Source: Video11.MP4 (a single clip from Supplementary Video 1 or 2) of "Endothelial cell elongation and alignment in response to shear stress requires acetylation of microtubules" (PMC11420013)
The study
The authors grow human endothelial cells in culture, keep them static or expose them to laminar shear stress, and use drugs and CRISPR gene inactivation to test what microtubules and their acetylation do in the cells' response to flow.

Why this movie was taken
It belongs to a set of live recordings used to check microtubule activity under each treatment. Cells were transfected with EB3-GFP (green), a marker of microtubule growth and polarity. The set covers DMSO control, taxol, nocodazole, colchicine, tubacin (HDAC6 inhibitor), 5z-7-oxozeaenol (TAK1 inhibitor), and loss of HDAC6 or aTAT1, each without flow or with 48 h of laminar shear stress. The frames carry no treatment label, so which condition this clip shows is unsure. Single panel, spinning disk confocal, denoised; per the methods, one image every 2 s for 2 min. Scale bar 20 µm.

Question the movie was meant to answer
What does EB3-GFP do in this cell over two minutes: where is it, does it move, and if so in which directions and how does this change over time?

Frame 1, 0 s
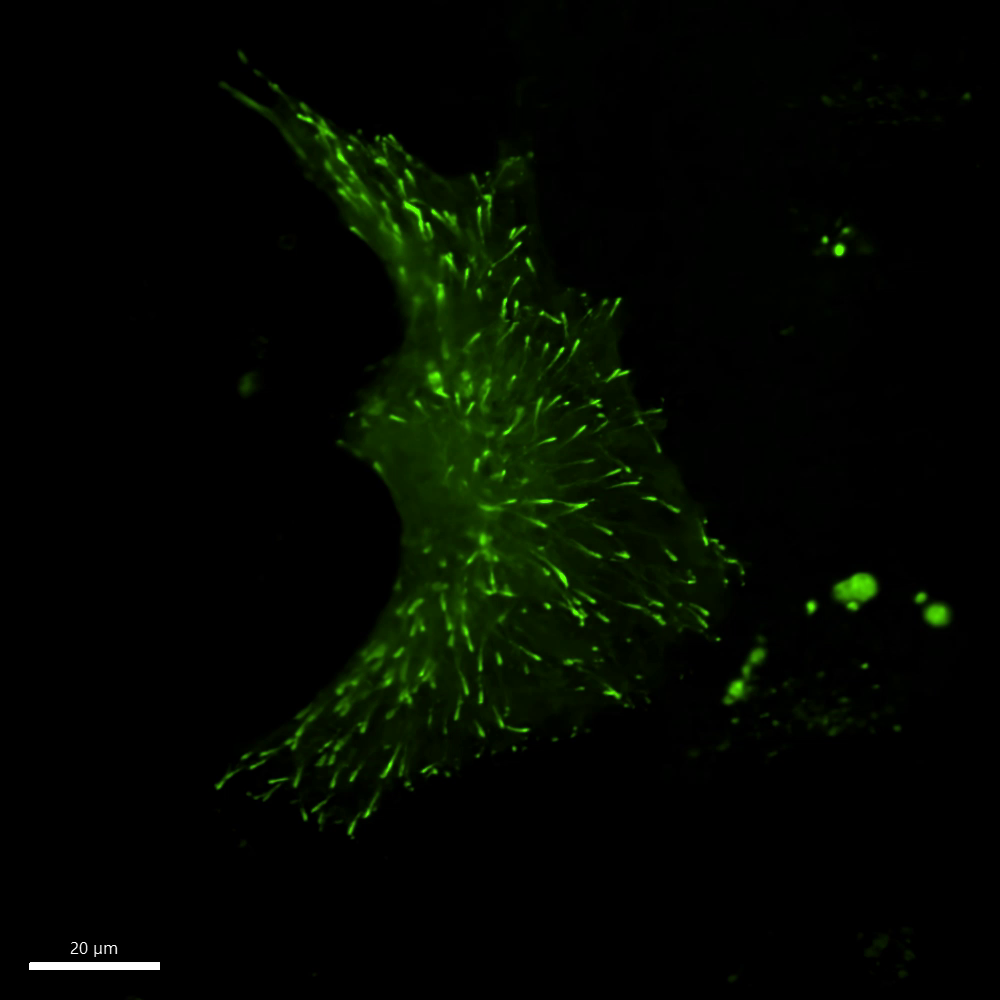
This endothelial cell is probably growing microtubules at many sites at once, from a central region out to its margins. Microtubules are tubulin polymers that alternate between growth and shrinkage. EB3 recognizes the fresh, GTP-like tubulin cap at a growing plus end and leaves as that cap matures, so EB3-GFP normally appears as a short comet with its bright head forward, and a paused or shrinking end goes dark. The marker therefore reports growing ends, not the whole network.

Here, a few hundred comets fill the cytoplasm over a dim haze of unbound EB3. They fan out from a region near the cell's concave side toward the broad convex edge, and line up along the two tapering arms. A bright spot in that region could be the centrosome or a cluster of comets. Many comets have a brighter outer end and a tail pointing inward, which predicts outward growth, though one frame cannot show motion. The smooth, comet-poor area beside this central focus is probably the nuclear region. Its haze is no dimmer than the nearby cytoplasm, so EB3 in cytoplasm above or below the nucleus probably contributes.

The study's compiled Supplementary Video 2 shows this same recording as a static cell given 5z-7-oxozeaenol, the TAK1 inhibitor. TAK1 activates the tubulin acetyltransferase αTAT1 (PMC5923212), so acetylation may be reduced here, but EB3 does not report it. The next frames test whether these ends advance, how fast, and whether they stop at the edge.

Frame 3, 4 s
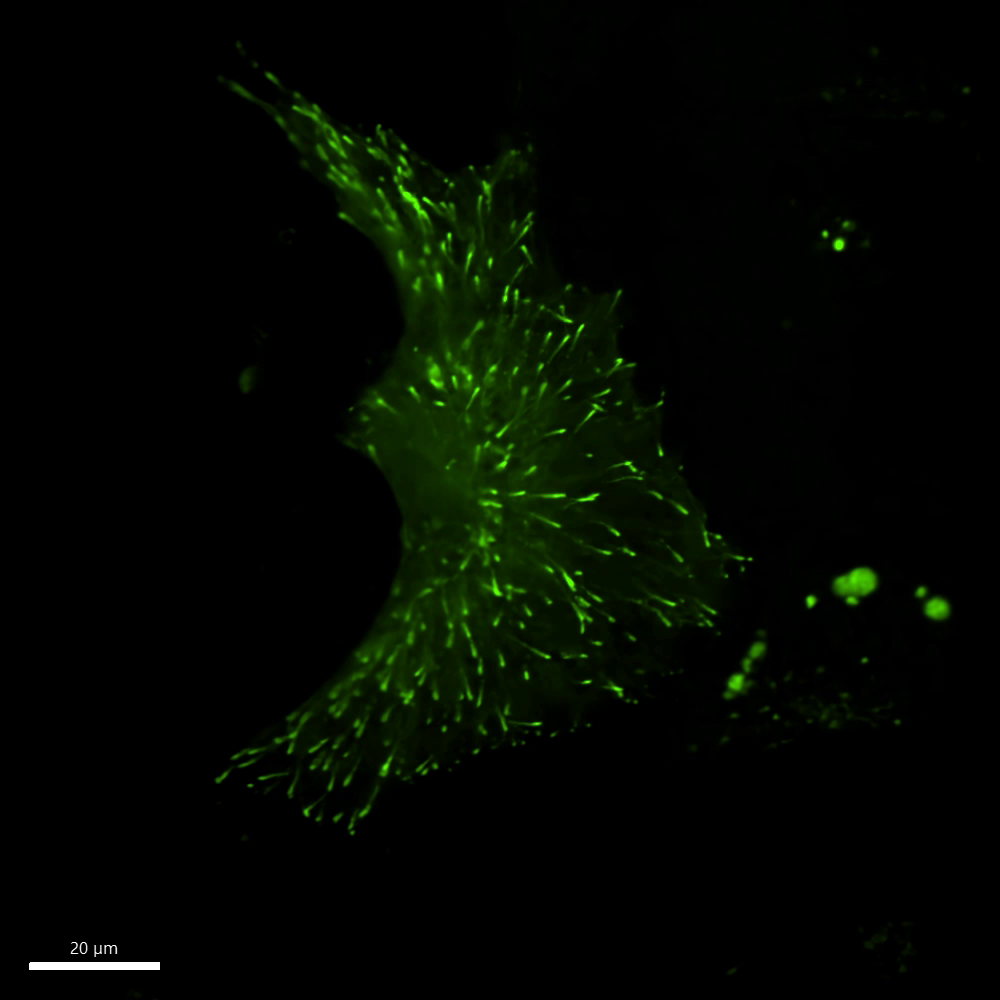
The microtubules are growing: their EB3-capped plus ends advance outward, confirming the direction the comet shapes predicted. After allowing for a small shift of the whole field, several comets I can follow across the broad convex side each advance about 1.5–2 µm in 4 s, roughly 0.4 µm/s. They move along their own long axes, diverging with the radial array. That is a brisk rate for microtubule polymerization in cultured cells. The EB3 patch probably moves because new GTP-tubulin adds at the tip while the older lattice behind matures and releases EB3.

The bright spot in the central region does not stay put: it moves about 1.2 µm toward the lower part of the cell and dims, while short comets around it change arrangement. It therefore looks more like growing ends crowded together than a fixed centrosome, although nucleation at a centrosome nearby remains likely. The larger bright body above it does stay put, so it is probably an EB3-GFP aggregate or vesicle rather than a growing end.

Behaviour varies at the margin: one comet runs along the convex edge, while some spots at the arm tips barely advance, perhaps slowed there. TAK1 inhibition clearly has not abolished plus-end growth in this cell.

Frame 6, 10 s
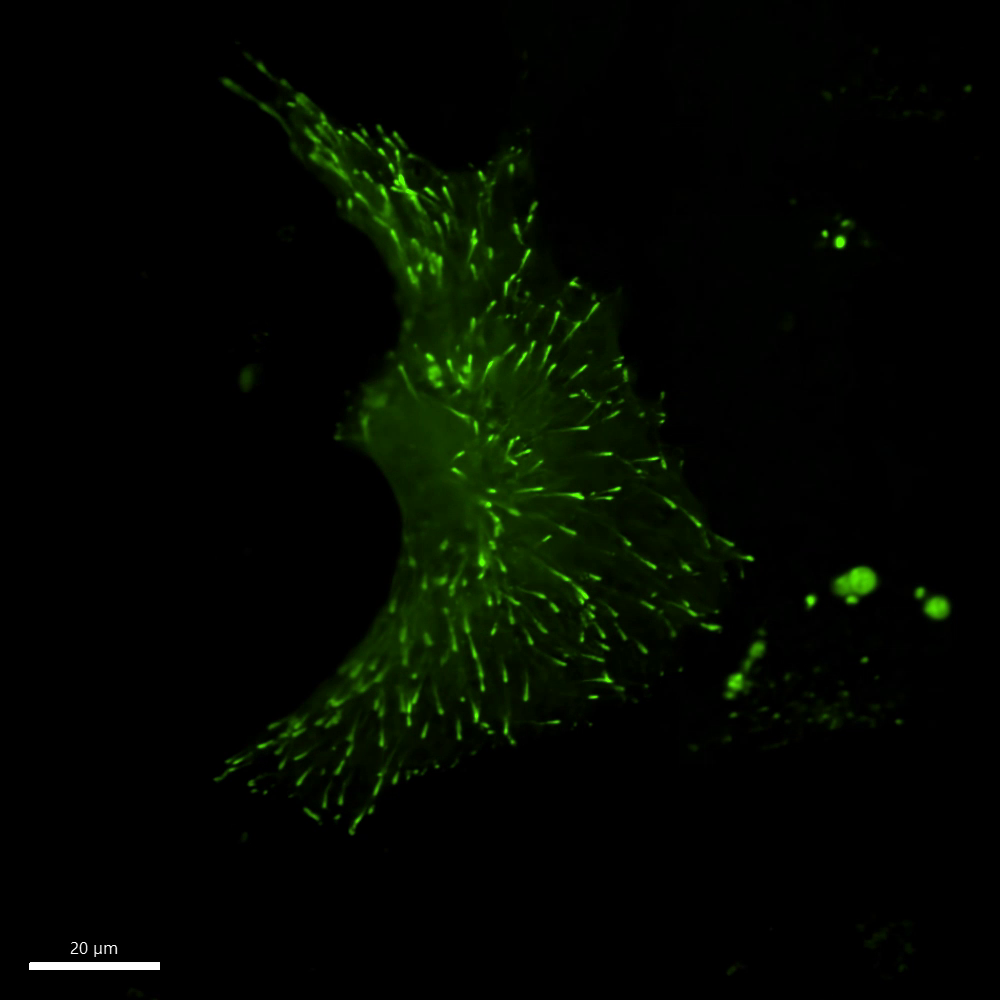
The radial microtubule array keeps growing outward at a steady pace. Several EB3-capped ends on the broad convex side advance about 3–4 µm in 6 s, or roughly 0.5–0.6 µm/s, so the earlier 0.4 µm/s was probably a low estimate. Each follows a nearly straight path away from the cell center, and comets in both arms stay aligned with the arm, perhaps because existing microtubules and the narrow shape guide them.

Different ends meet different fates at the margin. One comet slides about 3 µm along the lower edge, so that plus end has apparently been deflected and is still polymerizing. EB3 fades from another at a corner of the convex edge, which fits a pause or a switch to shrinkage, though a dark end cannot tell which.

Not all growth is outward: a few short comets point inward over the nuclear margin. Comet density looks unchanged, so new or rescued growing ends probably replace those that lose EB3.

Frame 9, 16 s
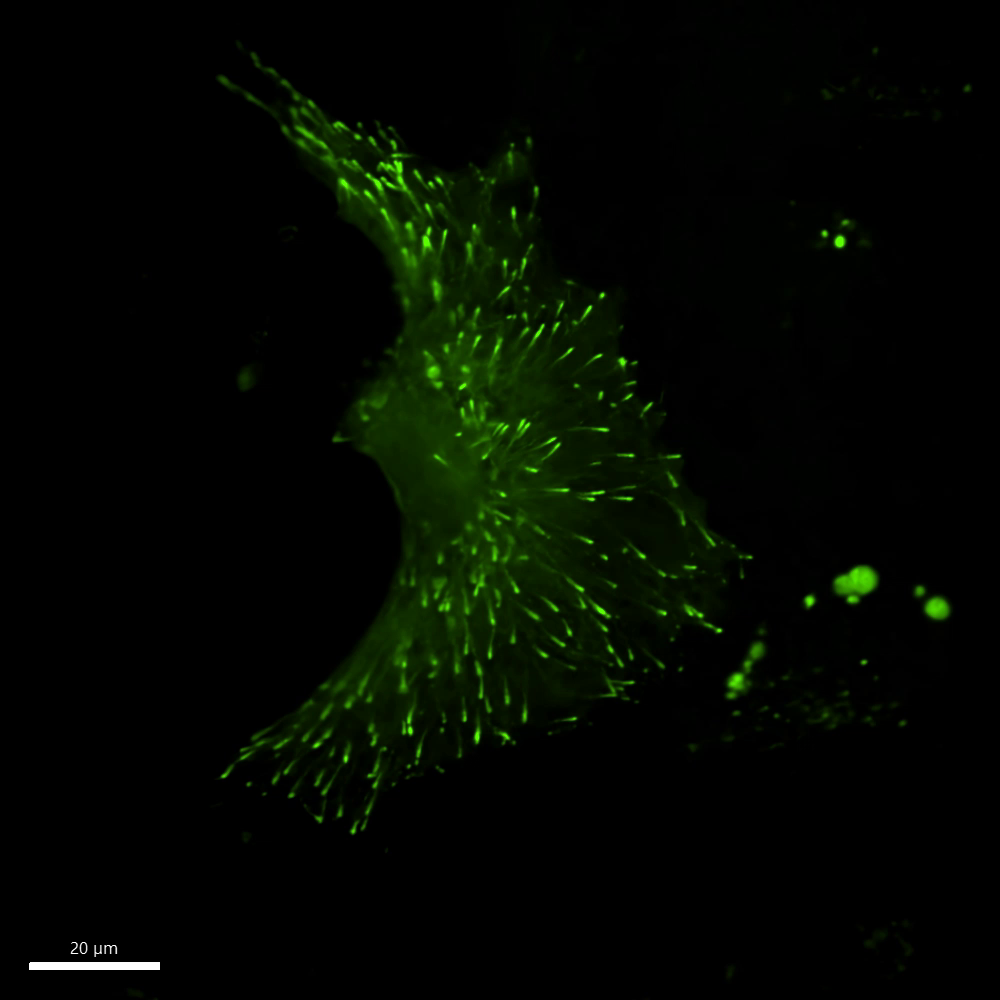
The microtubule array is still growing at an unchanged rate: several EB3-capped ends on the broad convex side advance another 3–4 µm in 6 s, about 0.5–0.6 µm/s. No slowing or collective change in direction is visible, which fits steady polymerization rather than a cell-wide response.

One comet crosses the nuclear margin and runs over the nuclear region at a similar rate, probably along its upper or lower surface. This refines my earlier "inward" reading, because that end is still growing away from the focus. It fits a centrosomal array extending both ways around an off-center nucleus.

Just beyond the focus, the star-like cluster of comets gives way to near-parallel ones heading toward the convex edge. New nucleation probably supplies some of them, though rescue of older microtubules could too.

At the edge, one outward end reaches the margin, while EB3 signal at two convex corners barely advances. That fits stalling there, although one end replacing another could look the same.

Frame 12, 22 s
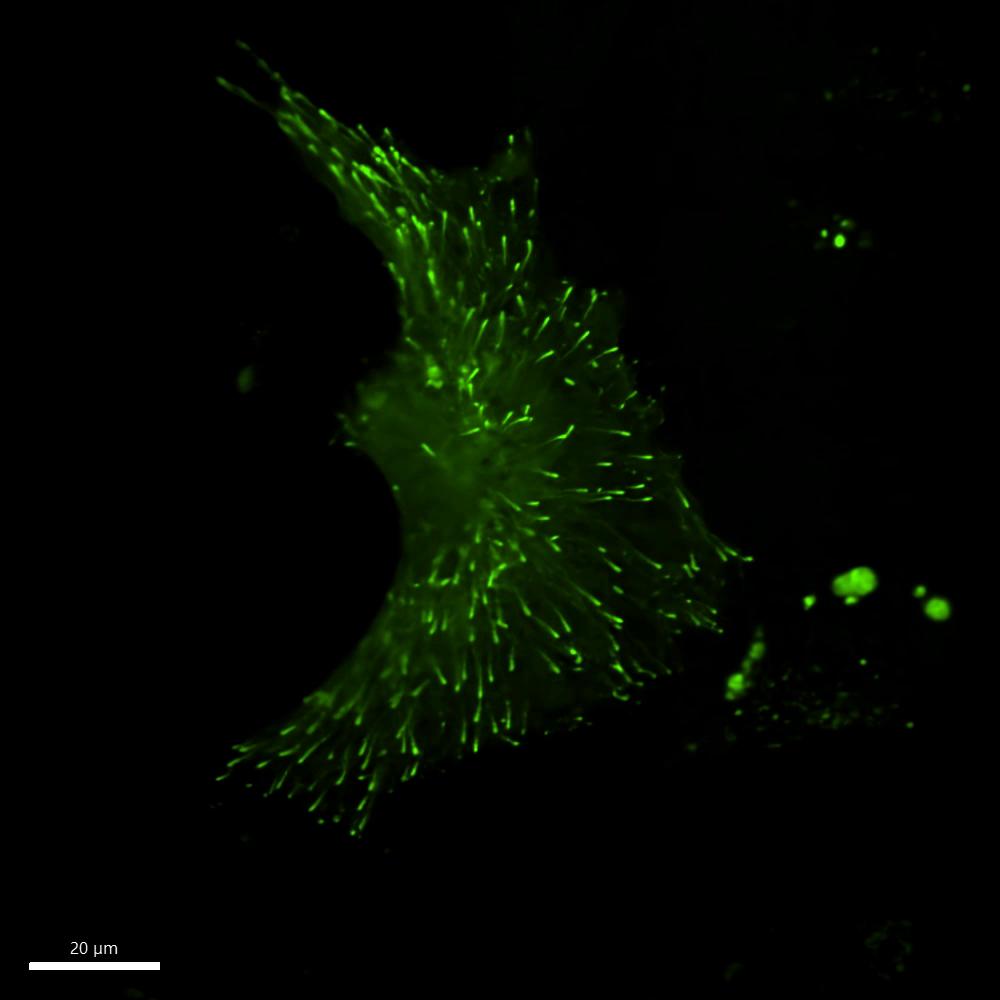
The microtubules keep polymerizing outward at the same pace: ends I can follow on the convex side advance about 3–3.5 µm in 6 s, roughly 0.5–0.6 µm/s, again with no cell-wide change in direction. The end over the nuclear region keeps heading toward the concave side, but nearer 0.4 µm/s. Part of its path may be vertical and so hidden.

The convex margin now shows two fates side by side. An end that reached the edge at 16 s loses most of its EB3 there, so growth has probably paused or switched to shrinkage, while another is close behind it. Nearby, an end grows about 3.5 µm along the margin, so contact with the edge need not stop polymerization.

Beside the focus, a faint spot at the nuclear margin becomes an elongated comet growing toward the convex side, fitting new nucleation or rescue there. The near-parallel group seen at 16 s has thinned, so some ends probably stopped early, unless they left focus.

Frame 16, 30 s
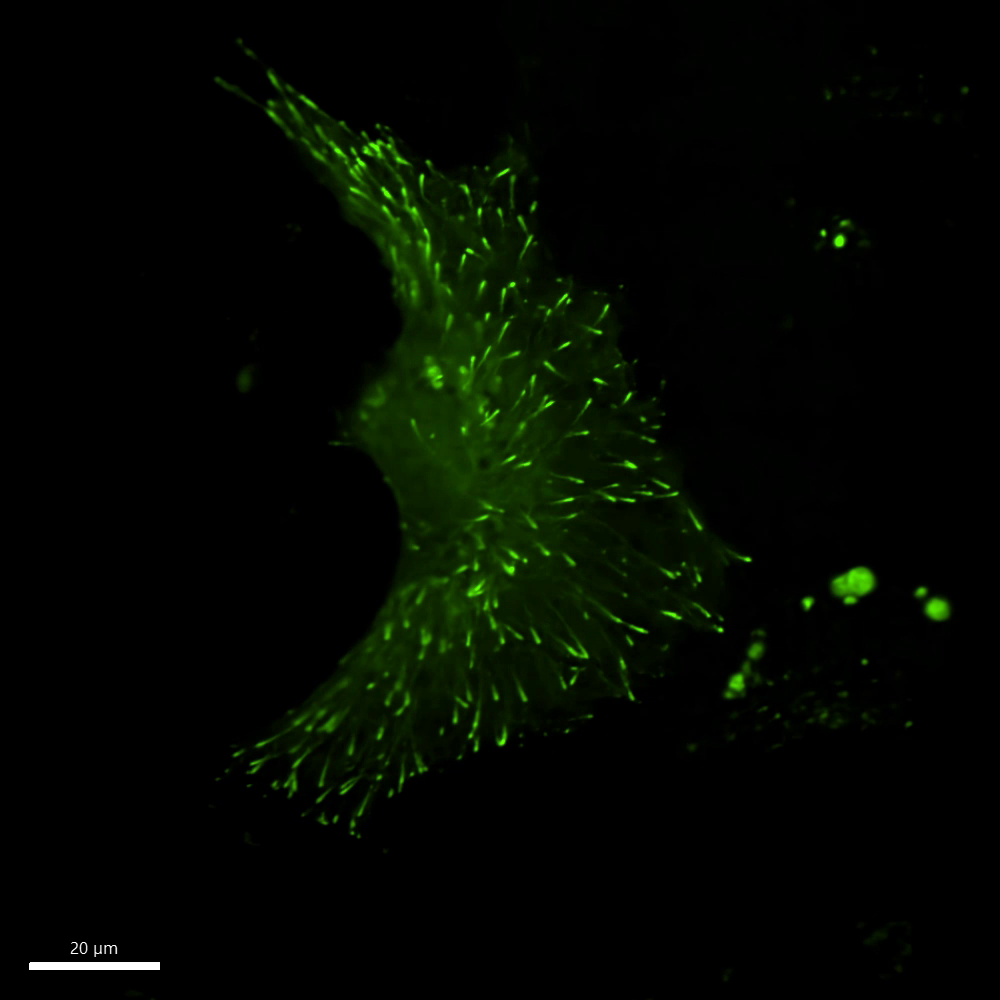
The microtubules keep polymerizing at a steady rate. Ends I can follow on the convex side each advance about 4 µm in 8 s, or 0.5 µm/s, with no cell-wide slowing or turn.

The end over the nuclear region covers about 4 µm too, so its slower pace at 22 s was probably measurement error or a hidden vertical stretch. Its path now curves toward the upper arm, perhaps because the microtubule bends around the nuclear surface.

In that arm, growing ends push into both terminal prongs, while EB3 at the prong tips stays put. EB3 at two convex corners also persists without advancing, fitting slow growth against the edge or successive arrivals. Along the convex margin between them and the upper arm, another end keeps sliding at full speed, so it is probably blocked only when it meets the edge head-on.

Some ends on the convex side cross at an angle without any clear halt, probably passing at slightly different heights. Comets still fill the region near the focus, so initiation or rescue appears to keep pace with loss.

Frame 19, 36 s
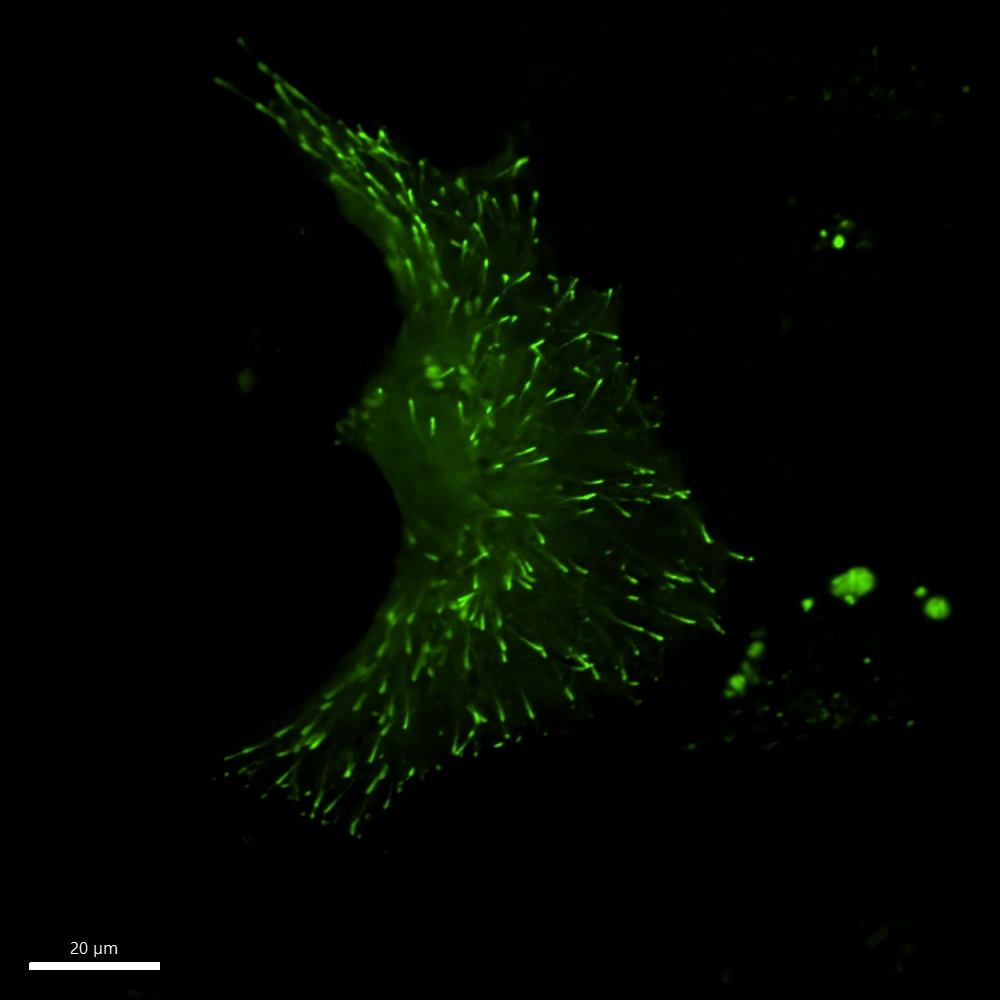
The microtubule array keeps growing outward at roughly 0.4–0.5 µm/s, and its centre is still supplying growing ends. Beside the focus, a compact bright cluster at 30 s spreads into a small fan of separate short comets directed toward the lower and convex margins. This fits several microtubules starting close together at or near the centrosome, although rescue or crowded ends separating could look similar.

Over the nuclear region, a faint spot becomes an elongated comet and advances about 2–2.5 µm, roughly parallel to the end tracked earlier; a third follows a similar course near the nuclear margin. All head toward the upper arm, so that path is probably a shared corridor along the nuclear surface, not one stray microtubule.

At a lower convex corner, a long comet reaches the edge and loses most of its EB3 within about 4–6 s, consistent with pausing or catastrophe. EB3 persists at other corners with little advance, while an end along the convex edge between them still grows about 2.5 µm. Edge contact therefore still has mixed outcomes.

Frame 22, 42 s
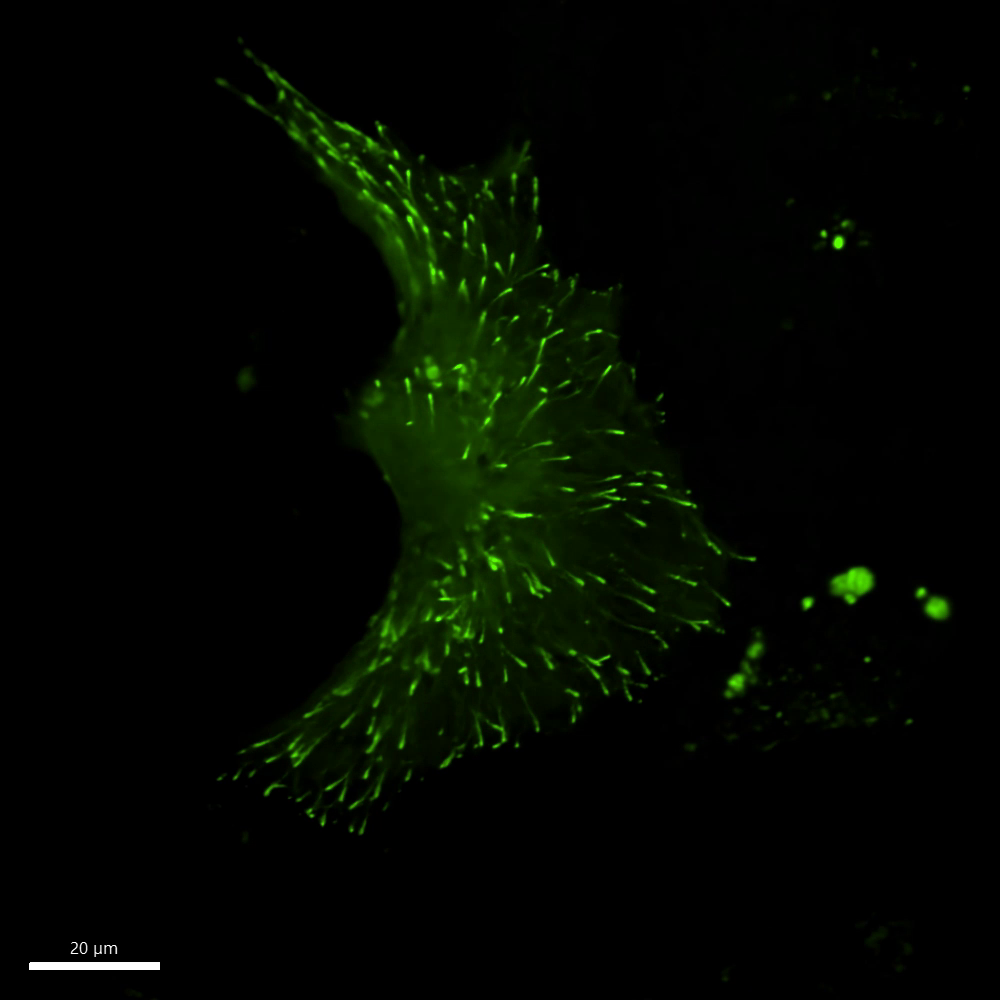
The array keeps polymerizing outward, typically at 0.4–0.5 µm/s: several ends on the convex side, including the near-parallel group, advance faster, about 3–3.5 µm in 6 s. Two ends over the nuclear region gain about 3 µm side by side toward the upper arm, supporting the shared corridor.

Near the nuclear margin on the convex side, one comet runs the other way, bright head inward, advancing about 2–2.5 µm over the last 4 s. That microtubule grows back toward the center, so it probably either bends back or starts at a non-centrosomal site, such as the Golgi. The array is strongly biased outward, but not purely radial.

The fan beside the focus disperses as its comets separate, while a new bright cluster builds nearer the nucleus, fitting another local burst of nucleation or rescue, or crowded ends overlapping. EB3 dims at the small projection below the upper arm, consistent with an arriving end stopping there.

